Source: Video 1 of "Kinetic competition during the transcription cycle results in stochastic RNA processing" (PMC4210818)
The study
The authors image single RNAs in two colours in human U2-OS osteosarcoma cells to study the timing of transcription, splicing and transcript release. The cells carry a stably integrated, doxycycline-induced human β-globin reporter gene.

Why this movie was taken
It is part of the basic description of the reporter cells; no drug or splicing-factor mutant is mentioned for it. Red is PP7 coat protein-mCherry, which binds hairpins in the reporter's second (last) intron; green is MS2 coat protein-GFP, which binds hairpins in the 3' UTR of its last exon. RNA still holding the intron carries both labels; spliced RNA only green. The small diffraction-limited spot in a nucleus is the transcription site; large orange shapes in nuclei are nucleoli. One merged panel with several nuclei, widefield, shown as a maximum projection of a z-stack (7 or 9 planes, 0.5 µm apart). The methods give one stack every 10 s; the movie has no printed clock or scale bar.

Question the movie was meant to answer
How do the red and green signals at the transcription site behave over time in individual cells?

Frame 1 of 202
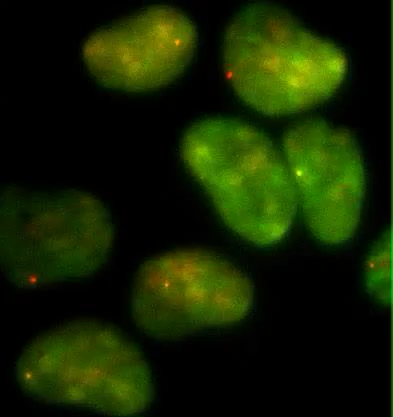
These cells carry a doxycycline-induced β-globin reporter whose RNA reports its own processing. As RNA polymerase II moves along the gene, it first makes the hairpins in the last intron, which PP7-mCherry binds, and then those in the 3' UTR, which MS2-GFP binds. Several nascent RNAs tethered at one gene locus concentrate the coat proteins into a spot. The mCherry signal should fall when the intron is spliced out and degraded, or when an unspliced RNA departs; GFP should fall when the transcript is released. The order of these losses would tell whether splicing precedes release, but a spot holding many RNAs blurs that order.

The reporter is already active in most of these cells: seven of the eight nuclei show a single transcription site, while the large central nucleus shows no clear one, so its gene is probably between bursts. The sites differ. Two at nuclear edges are mostly PP7-mCherry, as expected if polymerases have passed the intron hairpins but few have reached the 3' UTR. The others carry both labels in different proportions, and the site beside the central nucleus has the most MS2-GFP relative to PP7, possibly because some of its RNA is spliced and awaiting release. Unequal coat-protein levels could also shift these ratios, since the diffuse nuclear pool varies between cells, so changes within each cell over time will be more telling.

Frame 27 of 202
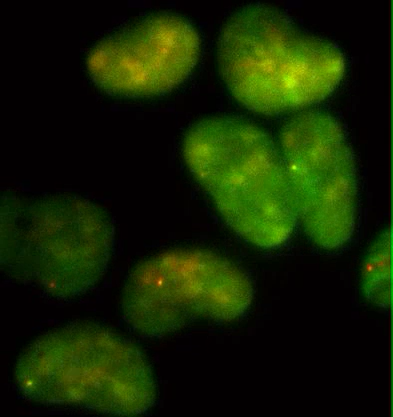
Each reporter gene is firing on its own schedule, as expected for bursty transcription. Over roughly four minutes, the silent central nucleus switched on: a small PP7-mCherry site appeared at its edge, gained MS2-GFP about 20 seconds later, then faded to a trace. That brief pulse fits one or a few RNAs making the intron, then the 3′ UTR, then leaving. The upper-left site dimmed, gave a short PP7-led pulse and vanished, while the lower-middle nucleus kept a bright, dual-labelled site, so initiation there probably continues.

At the right-edge gene, MS2-GFP rose and fell within about two minutes while PP7 stayed bright. Finished transcripts probably left while younger RNAs already held the intron, though lingering introns would look alike.

The bottom-left site shifted toward MS2-GFP mainly because MS2 rose while PP7 roughly held, so more RNA with a 3′ UTR accumulated there. It also resolved into two bright lobes for under a minute, possibly sister gene copies or a locus moving during the stack. The MS2-rich site beside the central nucleus persisted.

The upper-right PP7-rich site faded within three minutes without visibly gaining much MS2-GFP, which weakens my earlier reading of polymerases approaching the 3′ UTR. Premature termination or lingering excised introns could explain it, as could drift out of the imaged stack. The left nucleus's PP7 site also dimmed.

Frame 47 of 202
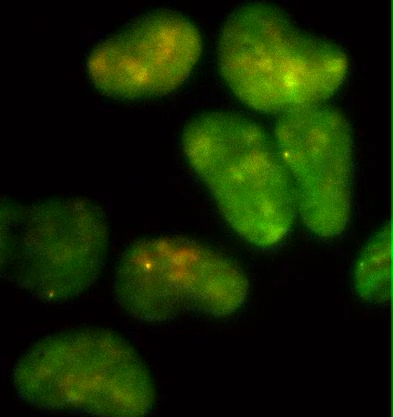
The reporter genes are now running through parts of the expected sequence: intron made, 3′ UTR made, intron lost, transcript released. At the right-edge nucleus, PP7-mCherry fell for about a minute, then MS2-GFP rose over the next minute or so with only a smaller PP7 return, leaving a site richer in MS2. Polymerases there probably reached the 3′ UTR with many introns removed at around that time. By the end this site had dimmed too. The left nucleus's PP7 site later gained MS2-GFP, supporting the elongation reading for this site.

The bottom-left site ended differently: both labels fell together within about 50 seconds and the site vanished. RNAs leaving with the intron still attached, splicing close to release, or the locus leaving focus would each do this, so its loss does not show that introns went first.

Genes also refire. The lower-middle site did not fire steadily as I assumed: it sank to a faint PP7 remnant, then brightened PP7-first before gaining strong MS2-GFP. The MS2-rich site beside the central nucleus regained PP7 and brightened in both labels, implying new intron-bearing RNA. The central gene gave another weak pulse, PP7 slightly ahead, and again lost both labels together before going dark.

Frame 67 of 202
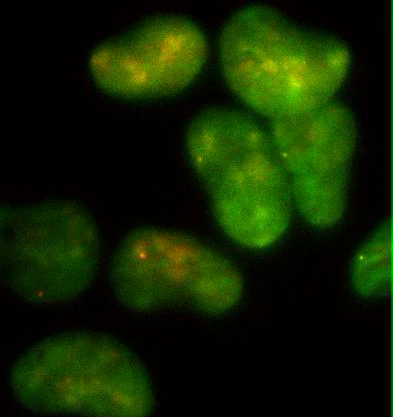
Two more genes lose MS2-GFP first, as the right-edge gene did early on. In the lower-middle and left nuclei, MS2-GFP dropped within about 40 seconds while PP7-mCherry stayed, leaving PP7-dominated sites for minutes. Finished transcripts probably left, spliced or not, while younger RNAs already held the intron but not yet the 3′ UTR; excised introns lingering at the gene could look the same. The lower-middle site has since brightened again with some MS2-GFP, which favours new polymerases reaching the 3′ UTR. No single order of loss therefore holds for every site.

The central gene fired again at its edge: a faint PP7-tinged trace became a clear dual-labelled spot within about 40 seconds, then dimmed but persisted, outlasting its earlier weak pulses. Its right-hand neighbour faded gradually in both labels to a faint remnant, as expected if release outpaces initiation. The right-edge site brightened with both labels, probably from new initiation. The upper-left gene gave a weak, mostly PP7 pulse for over a minute and then went dark, so few of its RNAs, if any, visibly reached the 3′ UTR. The bottom-left gene stayed silent.

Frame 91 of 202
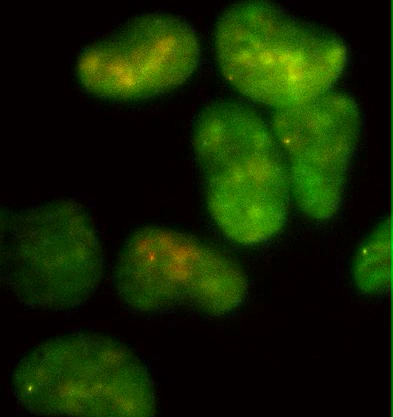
The reporter genes are still cycling out of phase. The bottom-left gene ended about five silent minutes: a faint site appeared and brightened in both labels together within about a minute, then briefly gained extra PP7-mCherry. Silence there was therefore a pause, and the joint rise suggests intron and 3′ UTR are made within a short time of each other, unless the locus also came back into focus. Beside the central nucleus, the remnant almost vanished, then became a bright dual-labelled site, as expected when fresh polymerases make intron-bearing RNA. The central gene went the other way, flickering between labels and then shrinking to a trace.

The lower-middle gene again lost its MS2-GFP within about 40 seconds while PP7 stayed, repeating its earlier pattern. The upper-right gene gave a short PP7-led pulse, vanished for most of a minute, then returned faintly with both labels and turned PP7-rich by the end.

The left nucleus's PP7 remnant faded without regaining lasting MS2. This weakens my suggestion of young RNAs heading for the 3′ UTR; lingering excised intron or premature termination fits better, though focus drift remains possible.

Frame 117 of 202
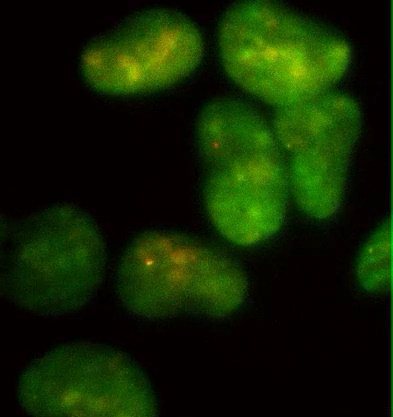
The bottom-left gene ran two pulses and then switched off. Its dual-labelled site dimmed, rebrightened with PP7-mCherry slightly ahead, and then lost both labels within about a minute, PP7 falling only 10 to 20 seconds before MS2-GFP. Some introns were probably removed just before the last transcripts left, but the gap is barely longer than the sampling interval, so release of partly unspliced RNA is also possible.

The central gene fell silent, then regained a spot carrying only PP7-mCherry, as expected if polymerases have made the intron but not yet the 3′ UTR. The lower-middle site sank to a minimum and recovered in both labels together over about a minute and a half; MS2-GFP strengthened further at the end, when the site briefly resolved into two lobes. New transcription reaching the 3′ UTR explains this better than lingering introns, and the lobes could be sister gene copies or movement during the stack.

The upper-right site faded, then returned with both labels before fading again, so this gene can make full-length transcripts despite its earlier PP7-rich pulses. The site beside the central nucleus dwindled to a faint remnant, while the right-edge site dimmed, refired with both labels and dimmed again. The left and upper-left genes stayed silent.

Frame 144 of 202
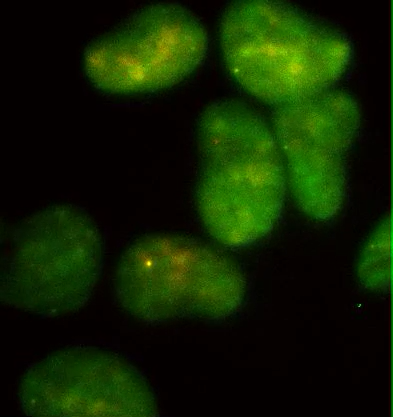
The central gene's RNA never visibly reached the expected next step. Its PP7-mCherry-only site persisted for about three minutes, then faded to a trace without visibly gaining MS2-GFP. This weakens my reading of polymerases heading for the 3′ UTR; premature termination or excised intron lingering at the gene fits better, although focus could contribute to the fading.

The upper-right gene did complete that step: a PP7-led site appeared and gained MS2-GFP within about 40 seconds, lost both labels together, then returned with near-equal labels. The joint loss does not say whether introns left before release. Beside the central nucleus, the remnant brightened for a minute or so with MS2-GFP exceeding PP7, and PP7 then faded faster. That is the clearest sign so far of introns going before the transcripts, though bleaching of the mCherry pool also favours MS2.

The upper-left gene broke its long silence with a PP7-led pulse that carried both labels for over two minutes. The bottom-left gene gave weak, slightly MS2-rich flickers, and the left gene showed a first faint MS2-rich site after minutes of silence. The lower-middle gene kept firing: MS2 dropped and PP7 jumped within one interval, then MS2 returned over the next minute, which implies renewed initiation.

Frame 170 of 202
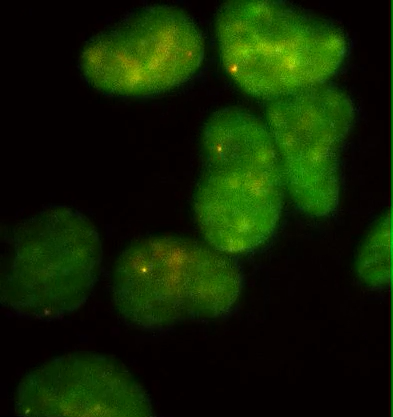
Several reporter genes have begun new bursts, most showing PP7-mCherry before MS2-GFP. The upper-right gene sank to a faint dual-labelled trace for over a minute, rekindled in both labels, then PP7 surged and MS2-GFP followed within about 50 seconds, making it the brightest site here. The central gene's faint PP7 trace lingered for about two more minutes before brightening and acquiring MS2-GFP. Both sequences fit a group of polymerases making the intron, then the 3′ UTR, before all introns are gone. The central gene can therefore make full-length RNA. Its MS2-GFP came only with the PP7 rise, so the earlier PP7-only signal probably belonged to other RNA or lingering intron.

The upper-left gene gave its strongest pulse in some time, dual-labelled for roughly a minute, then lost both labels together and came back PP7-only, as if it released its transcripts and reinitiated. The lower-middle gene went nearly dark for over a minute before refiring with both labels. The left gene resumed weakly, at first with slightly more MS2-GFP and only later with PP7, so PP7 does not lead everywhere. The right-edge gene gave a brief MS2-rich pulse before fading, and the site beside the central nucleus faded too.

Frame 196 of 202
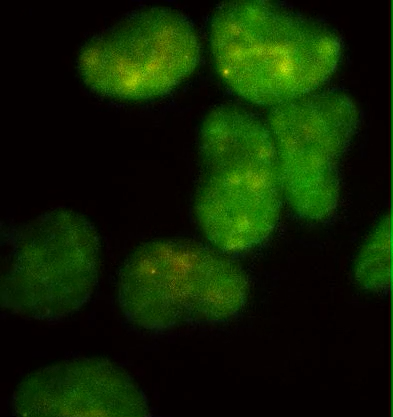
The upper-left gene ran a burst of nearly four minutes that held at least two waves of full-length RNA. Its PP7-mCherry-only site gained strong MS2-GFP within about 40 seconds; soon after, MS2 fell by almost half, PP7 falling less, and then MS2 recovered over the next minute. A first group of transcripts probably left while younger RNAs were still heading for the 3′ UTR. At the end both labels faded together over about a minute, so this burst does not show introns going before release: unspliced release, or splicing close to release, would fit as well.

The upper-right gene kept firing. Its dual-labelled site became PP7-rich, regained MS2-GFP, turned PP7-rich again and ended dual-labelled but dimmer. Release of older transcripts while younger RNAs already carry the intron would give this alternation, so the MS2 losses do not show that those transcripts left unspliced.

The central gene lost both labels gradually, leaving a faint trace, as expected when initiation stops. The lower-middle site fluctuated and weakened, and the left gene's PP7-rich site, after one more pulse, nearly disappeared. The bottom-left MS2 site weakened too, but it now lies at the edge of the field.

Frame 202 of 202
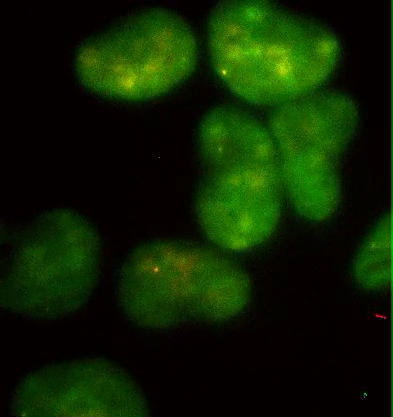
Even in this last minute, reporter genes restart independently. The central gene, down to a faint trace, regained a small site with MS2-GFP and PP7-mCherry together within about 20 seconds and held it to the end. Polymerases there probably made a few new RNAs that reached the 3′ UTR, so my last note's reading that initiation had stopped now looks doubtful. The locus returning to focus could also contribute. A faint site with both labels also appeared in the right-edge nucleus in the final 10 to 20 seconds.

The lower-middle site brightened mainly in PP7-mCherry, as expected if younger RNAs carry the intron but few have reached the 3′ UTR. The upper-right site briefly turned PP7-rich, then regained MS2-GFP, repeating its earlier alternation. The upper-left gene stayed at a trace.

Across the movie, then, each gene pulses on its own schedule. PP7 often leads MS2, but at the end of a burst the two labels often fall together, and sites holding several RNAs cannot show whether each one was spliced before release.

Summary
RNA polymerase II first transcribes the last-intron hairpins, bound by PP7-mCherry, then the 3′ UTR hairpins, bound by MS2-GFP. Intron removal should dim PP7 and transcript release should dim MS2. Over about 28 minutes (170 stacks at 10 s; roughly every sixth frame repeats the one before), eight cells fired this gene out of phase. Seven genes were active at the start, and the silent central gene pulsed within two minutes. The bottom-left gene lost its site by about 6 minutes, refired by 11, and lost both labels near 15, PP7 only 10 to 20 seconds ahead of MS2. The lower-middle gene refired often and was active for much of the movie, with dim intervals. The central gene held a PP7-only site from about 16 minutes that faded by 19, then gained both labels near 23. The upper-left gene went from PP7-only to dual-labelled, through two MS2 peaks, to a trace between about 23.5 and 27 minutes. Sites often reappeared in similar nuclear regions, consistent with one locus switching on and off.

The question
Both signals fluctuate over minutes, independently in each cell. PP7 often rises before MS2, by roughly 20 to 50 seconds where I could follow it, as expected from hairpin order. Signal loss is less uniform. Often both labels fell together, within one or two stacks: bottom-left (frames 39–45), central (41–44), upper-right (130–133) and upper-left (188–195), as if RNAs left with introns attached or were spliced near release, though focus loss would look alike. PP7 fell first beside the central nucleus (130–138) and marginally at bottom-left (103–110). MS2 fell first at right-edge (9–17), lower-middle and left (47–52), which could mean unspliced release, or older transcripts leaving while younger RNAs carry introns. Earlier live imaging of a reporter gene is cited as finding splicing about 85% post-transcriptional (PMC10997330), which fits frequent joint loss. The movie shows the fluctuations clearly but answers the splicing order only partly: sites probably hold several RNAs, focus varies, and nuclear PP7-mCherry fell by nearly half while MS2-GFP hardly changed, probably bleaching, which biases late sites toward MS2. Quantified traces and cross-correlation over many cells would be needed.

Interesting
1. Some genes held PP7-rich signal for minutes with little visible MS2: upper-right (frames 1–18), left (51–80) and central (114–139). Premature termination, stalled polymerase or lingering excised intron could explain this. I am confident of the pattern, not the cause. Single-molecule FISH against intron and 3′ UTR, plus loss of DBR1, the enzyme that debranches lariats in human cells (PMC11139901), could separate these.

2. Two sites briefly became double while bright: bottom-left (frames 20–25) and lower-middle (115–118), each for under a minute. Replicated sister loci, a departing RNA, or a locus moving while the stack was taken could do this. I am fairly sure of the two lobes, with low confidence in the cause. A DNA label on the locus with an S-phase marker, or faster 3D tracking, would test it.

3. The central nucleus gained a shallow waist and its right-hand neighbour became tapered by frame 117, the taper already starting by 47, while the central nucleus kept its projected area; the central gene later fired. Cell crowding or cytoskeletal squeezing might fold nuclei without stopping transcription, though overlap or rotation could mimic lobes. I am moderately sure of the shape change. Lamin imaging and controlled confinement, with burst statistics, would test it.

